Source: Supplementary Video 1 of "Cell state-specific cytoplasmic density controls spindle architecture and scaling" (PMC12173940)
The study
The authors drive mouse embryonic stem cells (R1/E line) towards neural fates in adherent culture and ask whether and how the size and architecture of the mitotic spindle change as cells differentiate. They combine long-term live imaging, biochemistry, physical measurements of the cells and theory.

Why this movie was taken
It is part of the basic description of the culture model, following one field of living, unperturbed cells over days of neural differentiation. The cells stably express tubulin::GFP (grey; tubulin, free and in microtubules, including mitotic spindles). The caption says chromatin is stained with SiR-DNA (blue), but the first and last frames look grey only, so this channel may not be visible. Single panel, confocal time-lapse, 15 min per frame, 449 frames, about 112 h; printed clock in hh:mm at top left. Scale bar 25 µm. It is not stated how clock zero relates to the start of neural induction.

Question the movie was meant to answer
How do the shape, arrangement and division of the cells change, if at all, over several days in neural differentiation culture?

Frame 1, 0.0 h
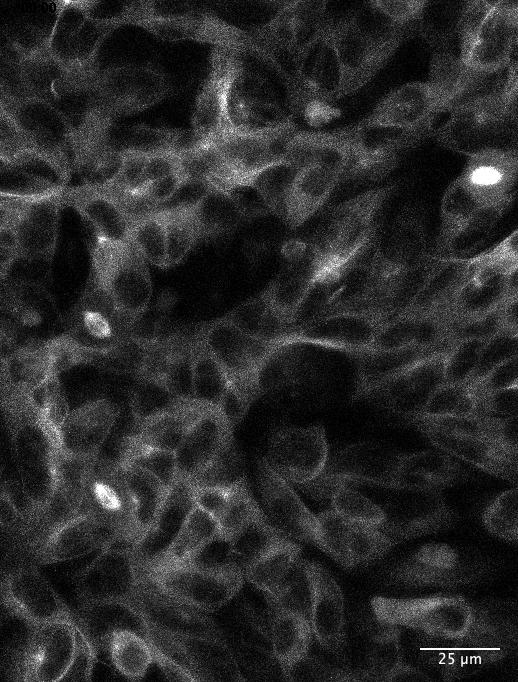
These are mouse embryonic stem cells in adherent culture being steered towards neural fates. Each one builds its microtubules from a shared tubulin pool. In interphase, microtubules support cell shape and transport. At mitosis the cell dismantles that array and reuses the tubulin in a bipolar spindle that separates the chromosomes. Neural progenitors are known to elongate, polarise and often form rosettes, dividing near the apical surface, while neurons leave the cycle and fill their processes with stable microtubules. The movie can therefore follow cell form, packing and division together.

At the start the culture is a proliferating, loosely organised sheet. Most cells are in interphase, with tubulin::GFP filling the cytoplasm and left out of the dark oval nuclei. Their outlines range from compact and polygonal to stretched, with microtubule-rich bundles along some edges. Dark spaces between them are probably cell-free gaps, or cells that express little tubulin::GFP or lie out of focus. Three cells hold compact, bright spindles about 9–10 µm long, probably at metaphase, though chromosomes are not visible to confirm it. The spindles are scattered, and I see no clear rosette or shared tissue axis. Shape alone cannot say how far neural commitment has gone.

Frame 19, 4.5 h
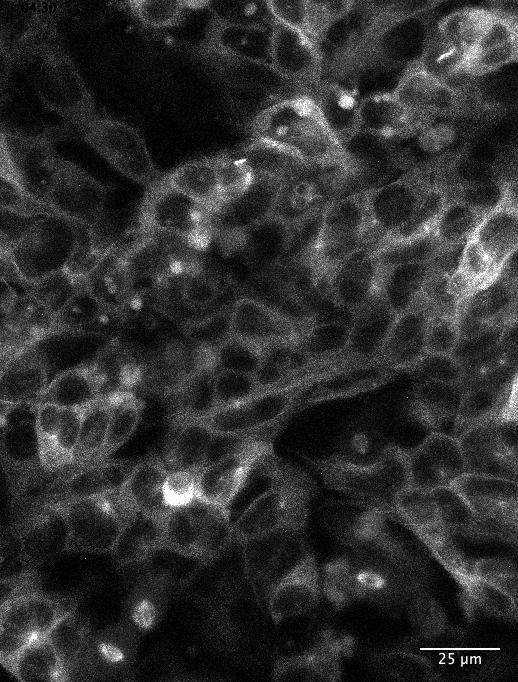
The culture keeps cycling rapidly while its cells rearrange and some apparently die. The first spindles are gone within 30 min, and new ones keep appearing in other cells. Whole divisions can be followed in neighbouring time points: beside the central gap, a compact spindle at 03:00 gives way by 03:15 to two small daughters joined by a tubulin bundle, and by 03:30 to a short, intense bar. A cell near the right edge at 00:15–00:30 and one at the upper right at 03:15–03:30 make the same change. The bar is therefore the midbody, where the constricting furrow compacts the remaining antiparallel spindle microtubules between daughters, and the compact spindles were at metaphase. Three cells now hold spindles, without a shared axis.

The sheet has also become more compact and cobblestone-like. Cells close the central gap while another widens near the upper left, so migration and neighbour exchange probably contribute along with proliferation, although a focus shift could exaggerate the change. From about 3 h, a blebbed cell near the upper edge gives way to bright round fragments, suggesting apoptosis, a known accompaniment of early neural differentiation. There is still no clear rosette.

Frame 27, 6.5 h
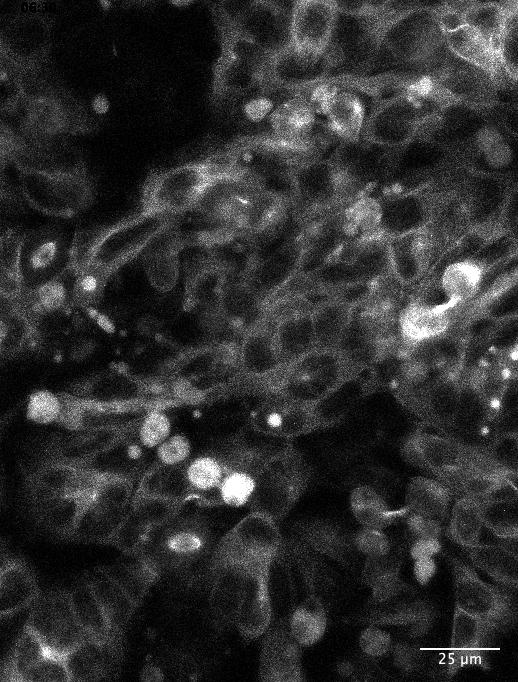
The cells are pushing one mitosis after another through the sheet, and single divisions can now be followed. Below the central gap, a metaphase spindle at 05:15 has lengthened by 05:30, as expected when anaphase microtubules push the poles apart, and by 05:45 the daughters are joined by a midbody that is still visible at 06:30. This confirms the earlier reading of the bars. Just below, two tubulin foci beside a dark nucleus at 05:45, probably separating centrosomes, have become a spindle with bright poles by 06:30. A strongly expressing cell near the right edge goes from spindle to bridged daughters in 15 min, both inheriting its high tubulin.

Cell loss is probably rising too. Several rounded cells show diffuse tubulin without a spindle; one at the left persists from 05:15, too long for a normal mitosis here. Another rounded cell is replaced by ragged protrusions, then two spheres, suggesting apoptotic blebbing, though abnormal division is possible. The upper-left gap widens as bordering cells withdraw or leave the focal plane. Still no rosette.

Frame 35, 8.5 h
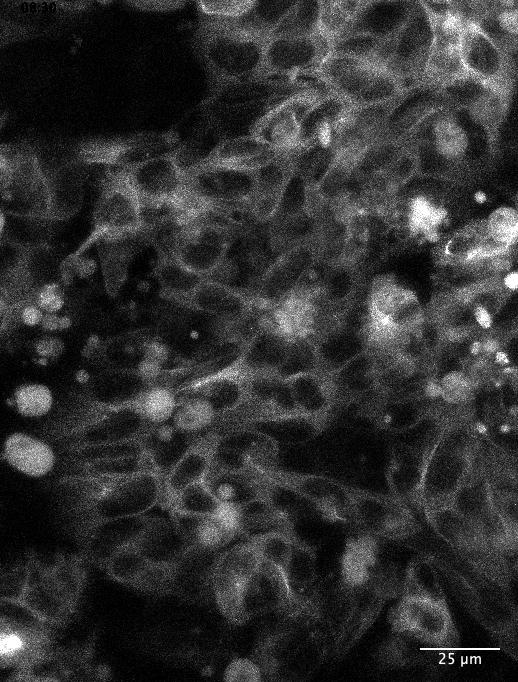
The dividing cells are now rebuilding their interphase microtubules well before they separate fully, so cytokinesis has a fast and a slow phase. The strongly expressing daughters that were bridged at 06:30 have flattened by 07:15, with tubulin arrays around dark, re-formed nuclei. Their bridge thins but remains until about 08:15 and is not visible at 08:30. This suggests abscission, in which ESCRT proteins are known to cut the bridge, though it may have left focus. The midbody below the central gap also lasts from 05:45 to at least 07:15. By contrast, a spindle right of centre gives way to a midbody-like bar between 07:15 and 07:30.

Next to the strongly expressing pair, a bright cell without a spindle turns ragged, spherical, then ragged again over 75 min, probably blebbing in apoptosis. Other rounded cells, including a pair left of centre, persist for two hours, also arguing against mitosis. The upper-left gap empties while spread cells encroach on the central one. No rosette has formed.

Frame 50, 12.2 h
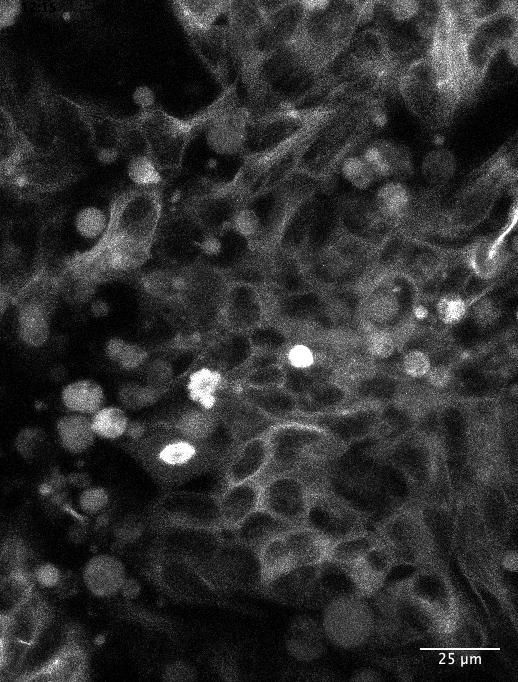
The cells are still dividing while the adherent sheet tightens into a compact, epithelial-like patch. By 10:30, cells below the centre have packed shoulder to shoulder, with microtubules outlining small, closely spaced nuclei. The sheet has also drawn back from the lower left, probably through stronger cohesion and contraction, although focus drift may contribute. The cells do not converge on a lumen, so this is not a clear rosette.

Two neighbouring spindles beside the upper-left gap at 10:30 give way to midbody-like bars by 11:00, and a spindle right of centre does the same between 11:00 and 11:30. Mitotic exit therefore remains fast. At 12:15 a strongly expressing cell left of centre holds a spindle about 11 µm long.

Death continues alongside, and it takes a cell that looked neuron-like. A strongly expressing cell extends a microtubule-rich process toward a neighbour from about 10:30 and reaches it by 11:00. By 11:30 cell body and process have collapsed into a bright, lobed mass, which rounds into a compact sphere by 12:00 and is unchanged at 12:15, so the cell probably retracted and died; this was no stable neurite. Tubulin-rich spheres without spindles also accumulate where the sheet withdrew, and another blebbed cell appears near the centre.

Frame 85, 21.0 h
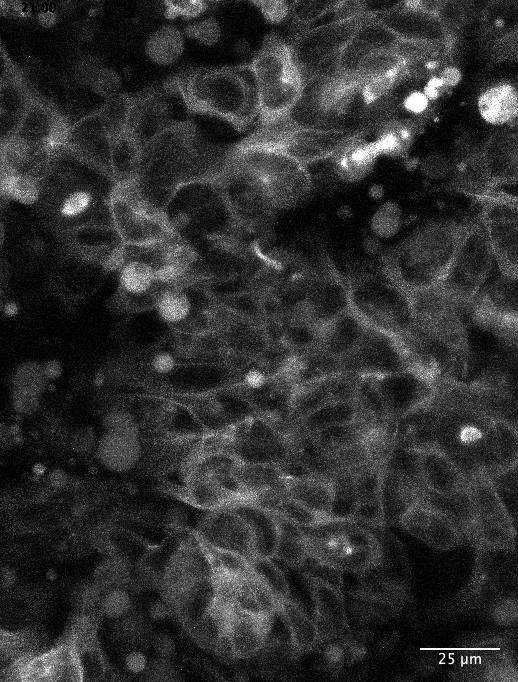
The culture is folding from a flat sheet into thicker, cohesive groups while it keeps cycling. Below the centre, cells gather into a rounded mound. Two closely apposed, strongly expressing cells divide there one after the other: at 16:30 tubulin gathers in a bright column beside their dark nuclei, by 16:45 the lower cell holds a spindle, and by 17:00 it has left a midbody-like bar while the upper cell holds its own spindle. By 21:00 the mound is multicellular, probably because daughters stay attached and cortical tension rounds the group. Its nuclei surround no visible lumen, so I would not yet call it a rosette.

Cells have also reoccupied much of the upper-left gap, while a cleft opens between the stretched upper band and the central mass by 16:30 and persists, consistent with tissue tension redistributing cells.

Spindles and midbodies recur throughout without a shared axis. At 21:00 two cells hold spindles, the longer about 9–10 µm, and a lower cell carries two tubulin foci, probably separating centrosomes.

Along the cleft, intensely fluorescent beads appear between 19:30 and 21:00, probably a strongly expressing cell fragmenting in apoptosis, though drifting debris is possible.

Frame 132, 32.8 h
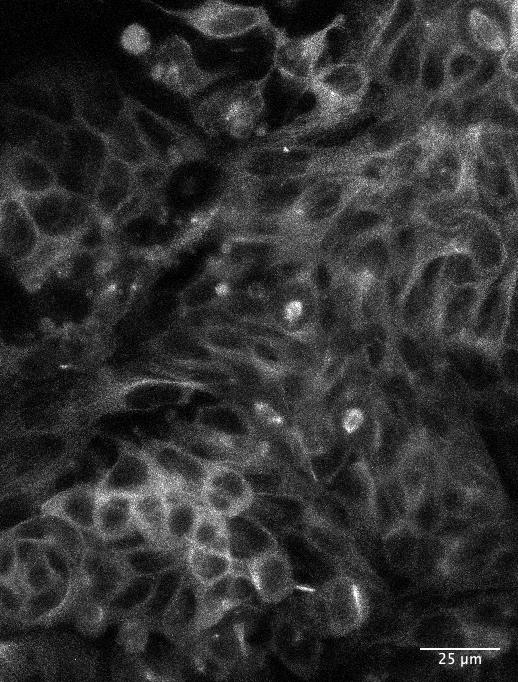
The culture is replacing its losses and filling in, probably because division outpaces death in this plane. Mitoses come in local clusters: at 25:00 several strongly expressing cells in the upper band and one above the mound hold spindles, and by 27:00 midbody-like bars lie among further spindles there. Near 30:45 about four neighbouring cells near the centre are in mitosis together, possibly sisters or cousins still in step. Beside them a rounded cell keeps a compact, irregular tubulin mass from about 29:00 to 32:45 without dividing, so it is probably arrested in mitosis or dying.

Death can follow division closely. At the upper left a strongly expressing cell is in anaphase at 27:00 and a linked pair at 27:15, but both daughters are lobed fragments by 27:30, when a nearby cell also breaks up. Otherwise the cleft has closed by about 28:40 and most large, tubulin-rich spheres have gone, probably shed or engulfed.

The mound looks like a ball of small, round cells only at 30:45–31:15 and like a cobblestone before and after, so the plane may briefly have cut it at another height. At the right, cells now lie elongated side by side, suggestive of early neuroepithelial packing, but no lumen is visible.

Spindles measure about 10–14 µm in the spread, brighter cells at 25:00, against roughly 9–11 µm in the packed centre later. Crowding may matter, but tilt and brightness could explain so small a difference.

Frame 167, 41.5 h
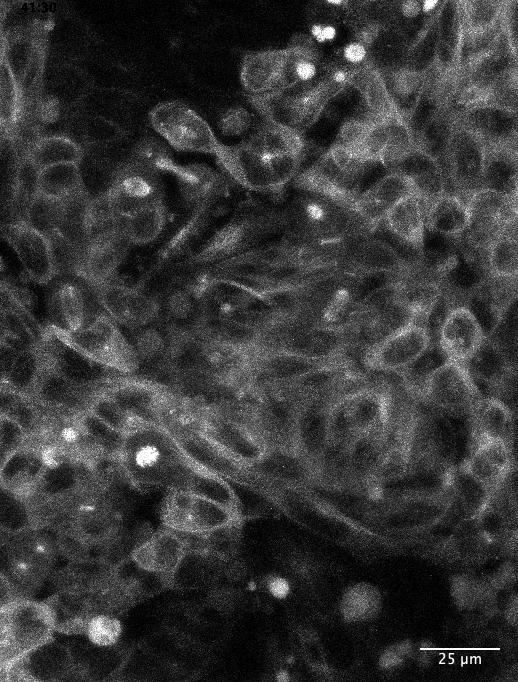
The sheet packs to its densest state yet, then partly breaks up again while it keeps cycling. Through 37 h the small cells of the lower-left cobblestone stay tightly joined, but by 41.5 h that group has loosened into scattered cells, with dark space opening along its lower edge. A burst of cell loss starts at about 37.5 h: strongly fluorescent beads appear within the cobblestone, and over the next hour several cells in the upper and right parts of the sheet turn into lobed or beaded bodies, probably by apoptosis. The earlier gain over cell loss therefore did not last. Crowding or failed differentiation could be driving the death, though some cells may simply have left focus.

Mitosis continues. Around 38.5 h at least four scattered cells hold bright spindles, without a shared axis; the longest, beside the upper-left gap, is about 12–13 µm. At 41.5 h spindles, paired foci and midbody-like bars coexist, so division is not synchronised.

At the lower right, elongated cells wrap around a rounded group from about 37 h and still do at 41.5 h. This could be an early rosette-like arrangement, but no lumen is visible.

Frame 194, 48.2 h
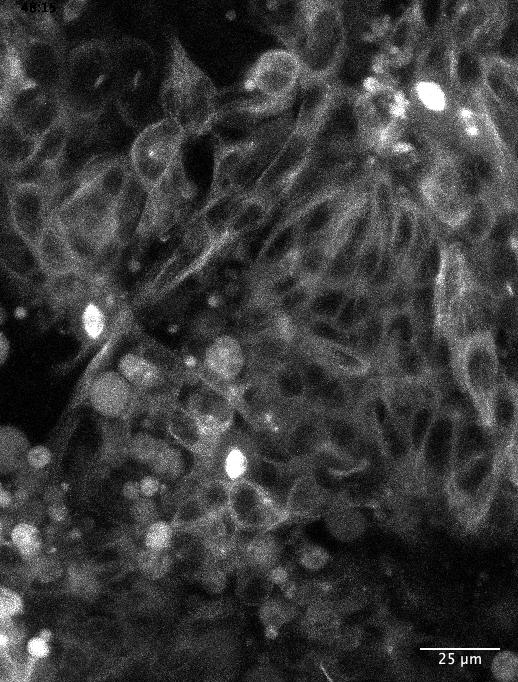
The cells at centre right are becoming elongated and aligned, the clearest hint yet of neuroepithelial organisation. By 45 h they begin to fan out from a point at the upper right, and by 48.2 h slender cells with narrow nuclei taper towards it. Apical constriction with shared adhesion could produce this in neural progenitors, but sheet tension could also align them; I see no lumen, so it is at most rosette-like. The wrapped group I noted at the lower right has not persisted as such.

At the lower left, losses win. Tubulin-rich spheres multiply from 43.8 h, the packed cells give way to debris, and a gap opens at the left edge by 48.2 h, probably through apoptosis and detachment. A fragmented cell also appears near the upper right by 48.2 h.

Division continues on both sides. Three strongly expressing cells hold spindles about 10 µm long at 48.2 h, none recognisable at 47 h, so assembly is still fast. Their axes are not shared.

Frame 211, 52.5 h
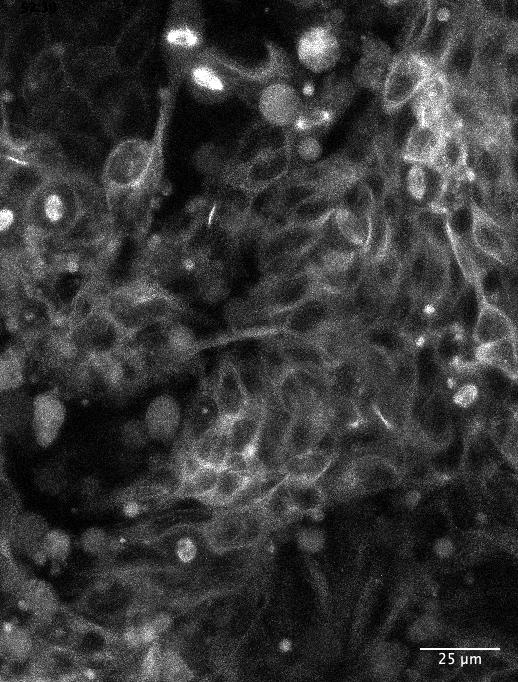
The cells keep dividing as the sheet draws into a more cohesive central mass, while the fan of slender cells fades and then partly returns. Between about 49.2 and 51.2 h its cells give way to a cobblestone of small nuclei, but elongated cells radiate from the upper side of the mass again by 51.8–52.2 h. They may have relaxed and re-formed, or the focal plane may have cut the same cells across for two hours, so the order is recurrent but not yet firm. The mass's lower border becomes a smooth arc by 50.5–51 h, consistent with tension along a cohesive edge, though it is less distinct by 52.5 h. At the lower left, cell material clears and the gap grows, probably by continued detachment; at the right, bright beads appear among the cells from about 51.2 h, suggesting apoptosis.

A spindle beside the upper-left gap at 51 h becomes a pair of daughters joined by a tubulin bundle at 51.2 h, and then a midbody-like bar that is still there at 52.5 h, so exit is rapid and bridge removal slower. Three neighbours in the upper mass hold spindles together at 51.2 h. Stretched cells spanning the upper gap also enter mitosis: two neighbouring spindles, about 10–11 µm long, appear there between 52.2 and 52.5 h.

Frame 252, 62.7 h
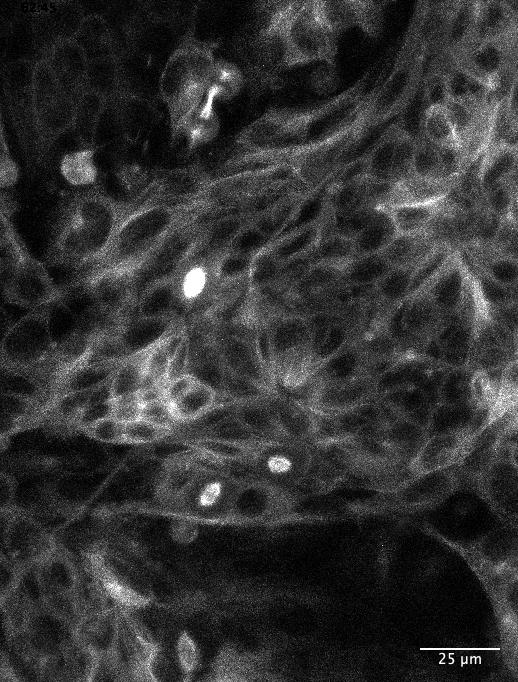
The cells are organising into a more cohesive, probably neuroepithelial tissue, with repeated radial arrangements that strengthen the case for early rosettes. The upper-right fan sharpens at 54.2 h, and from 56 h elongated cells converge on a point near the centre of the mass. That focus is unclear at 59.2 h but evident again at 61 and 62.7 h, when cells also converge at the right. Shared apical constriction could gather cells this way, but no lumen or polarity marker confirms it.

Long, aligned cells now border the mass above, and a taut lower edge spans the emptied space, consistent with tension. Tubulin-rich spheres largely clear by 59.2 h, so visible loss has slowed. A strongly expressing group stays together throughout, possibly a clone.

Division continues: at 62.7 h three spindles in the mass measure about 7–11 µm, while a cell in the upper gap is in telophase, a bright central bundle joining its separated poles.

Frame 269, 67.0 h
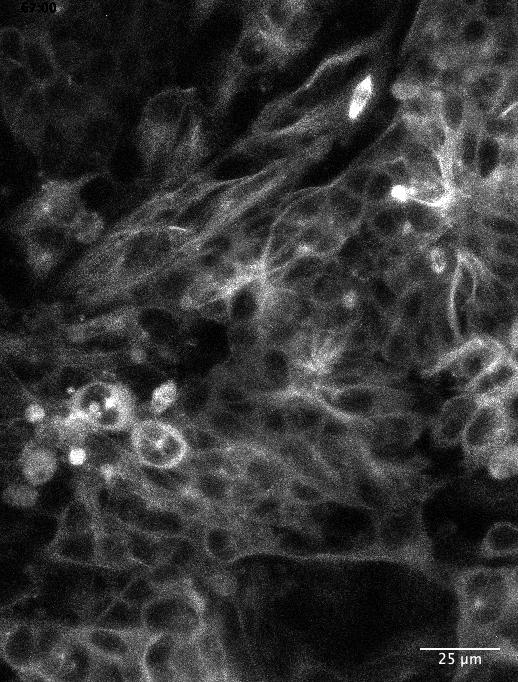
The cells are strengthening their radial order, making early neural rosettes more likely. At the right, microtubule-rich processes already converge from two sides at 64 h and form a clear star by about 65.5 h; a central focus is a small star by 64.8 h, and further foci are visible at 67 h. Mitosis gathers beside these foci. A rounded cell against the central hub holds a compact spindle at 65 h, and another stands just above it at 65.5–65.8 h; spindles also lie close to the right hub at 65.2, 65.5 and 66 h. Neural progenitors are known to divide at their apical side, so this fits an apical hub, although I see no lumen.

The strongly expressing group, possibly a clone, breaks down. Its lower-left edge turns ragged at 64.2 h, spheres accumulate, and by 67 h a rounded cell contains bright bodies, suggesting apoptosis, perhaps with engulfment. Its round neighbour instead has a bright aster-like focus beside its nucleus, as in a cell entering mitosis. Visible loss has therefore resumed.

Near that group, an anaphase cell at 63.5 h leaves a midbody-like bar by 63.8 h. At 67 h a stretched upper-band cell holds a spindle about 15 µm long, longer than those in the packed mass, though tilt and brightness could contribute.

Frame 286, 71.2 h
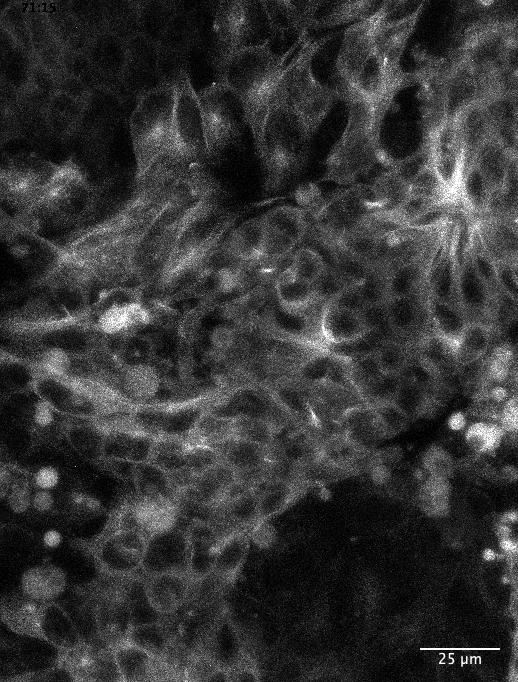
The cells at the right now hold a stable radial arrangement, which makes an early neural rosette more convincing. Their microtubule-rich ends meet at one hub throughout, and by 71.2 h elongated cells with narrow nuclei radiate below it. In the central mass, the upper focus fades by 68.5 h, while the lower one persists. Both hubs keep attracting mitoses: rounded cells with compact spindles stand beside the central hub at 67.2, 67.8 and 68.2 h and beside the right hub at 67.5–67.8 h, within about 10–15 µm of the point of convergence. In neural progenitors nuclei are known to move to the apical side to divide, so the hubs are probably apical; shared adhesion and constriction could hold them, but no lumen or polarity marker confirms this.

Mitotic exit remains fast. The long upper-band spindle lengthens by 67.2 h and leaves a midbody-like bar by 67.5 h, which lasts until at least 69.2 h; a neighbour goes from spindle to bridged daughters between 68.0 and 68.2 h. A spindle left of centre at 69.0 h gives way to a long, curved intercellular bridge by 69.8 h. In the strongly expressing group, one cell builds a spindle by 67.5 h even as its neighbours die.

Elsewhere, cohesion fails. The stretched upper band breaks into shorter cells separated by gaps, the lower gap enlarges, and a strongly expressing group at the right fragments into spheres, probably in apoptosis.

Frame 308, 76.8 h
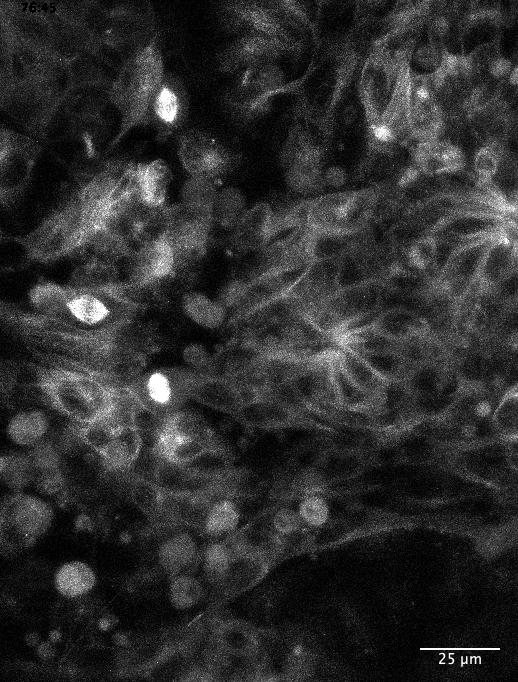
The cells now maintain two radial groups at once, which strengthens the case for early neural rosettes. The central hub persists throughout, and by 76.8 h it is a clear star of microtubule-rich processes. Cells keep rounding up against both hubs: beside the right one at 71.8–72.0 h and beside the central one at 73.8–74.0 and 75.8–76.0 h. Each holds a compact tubulin body in cleared cytoplasm, like the spindles seen elsewhere, and each is gone within about half an hour, so they are probably apical mitoses. No lumen is visible.

The right hub survives damage. Strongly fluorescent fragments appear on its upper side at 74.0 h and spheres remain above it, probably from apoptosis, yet processes still converge there as it shifts rightward. At the lower left, the packed sheet loses cohesion and rounded cells without spindles multiply. Cells at the lower right instead stretch along a new taut edge, partly reclaiming the gap.

Division also continues away from the hubs. A lower-left spindle at 72.2 h gives way to bridged daughters by 73.0 h, and at 76.8 h three cells on the left hold spindles about 10–13 µm long.

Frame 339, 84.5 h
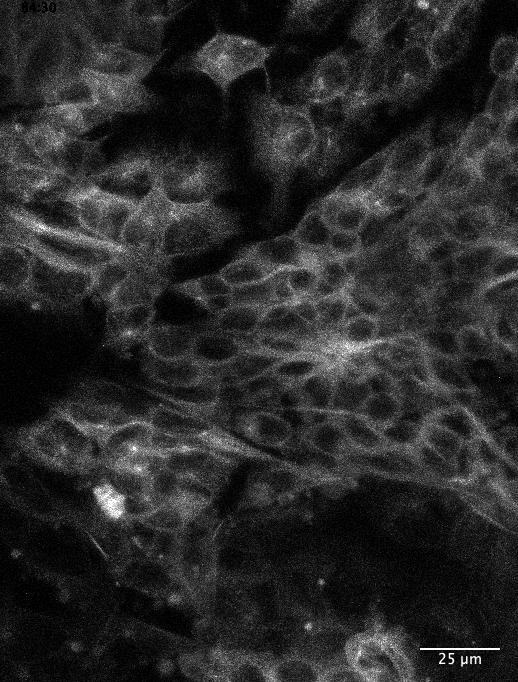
The cells consolidate the central mass into a cohesive epithelial-like tissue while it separates from its neighbours. Its radial hub stays a star from 77 to 84.5 h, when microtubules also outline tightly packed nuclei around it, so this is a lasting structure, probably an early rosette anchored by shared adhesion. A cleft develops along the upper-left side by 82.0 h and becomes a sharp border by 84.5 h, consistent with strong internal cohesion and tension.

Rounded cells and spheres, probably dying, accumulate and are still numerous at 84.2 h, then nearly all vanish within 15 min, as flat cells at the upper left come into view. This is too abrupt to read as recovery: the plane probably dropped toward the substrate, or loose cells were washed away.

Division continues, and again death can follow it. The three left-hand spindles are gone by 78.0 h, when midbody-like bars lie nearby; spindles recur at 80.5 h and bars at 82.0–83.2 h. In the upper gap a strongly expressing cell with a spindle at 82.5 h leaves a bar amid ragged blebs at 83.2 h and bright fragments by 83.5 h. At 84.5 h a compact, bright lower-left body, ragged 15 min earlier, is probably dying.

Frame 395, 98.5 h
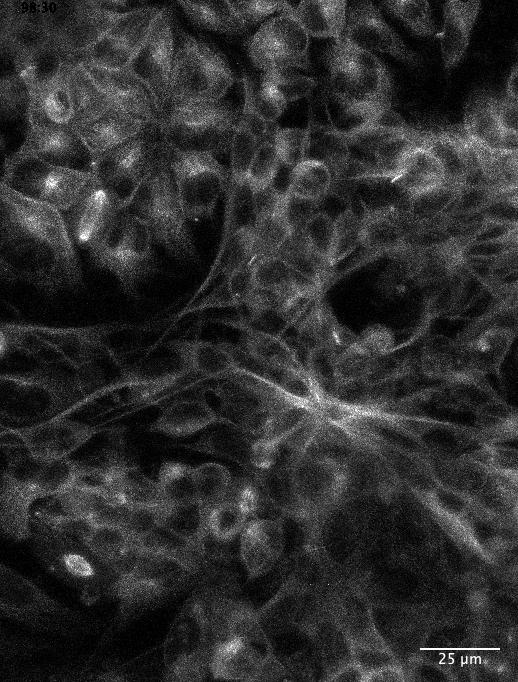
The cells are multiplying their radial centres, making early neural rosettes still more likely. The central hub remains a sharp star from 84.8 to 98.5 h, and a rounded cell sits against it at 88.8–89.5 h, possibly another apical mitosis. A second focus above it is already visible at about 86 h and clear at 91.5–93.8 h, and elongated cells converge on another to the right. Shared apical adhesion and constriction probably gather each group. The cavity opening between the upper and right groups from 96.2 h lies outside their foci, suggesting a tension-driven tear rather than a lumen.

Long microtubule-rich strands now cross the surrounding gaps from the mass; these may be stretched cells or early neurites. The upper-left cells instead build a broad colony with prominent microtubule foci, probably centrosomal arrays.

Division continues, but spindles are seen less often in this plane than in the first two days. At 85.2 h a cell in the upper gap holds a spindle about 16 µm long, and at 98.5 h the upper-left colony contains one about 17 µm long, probably in anaphase, and a lower-left cell one of about 10 µm. The bright body in the lower left persists as a sphere without a spindle until about 87.8 h, as expected of a dying cell.

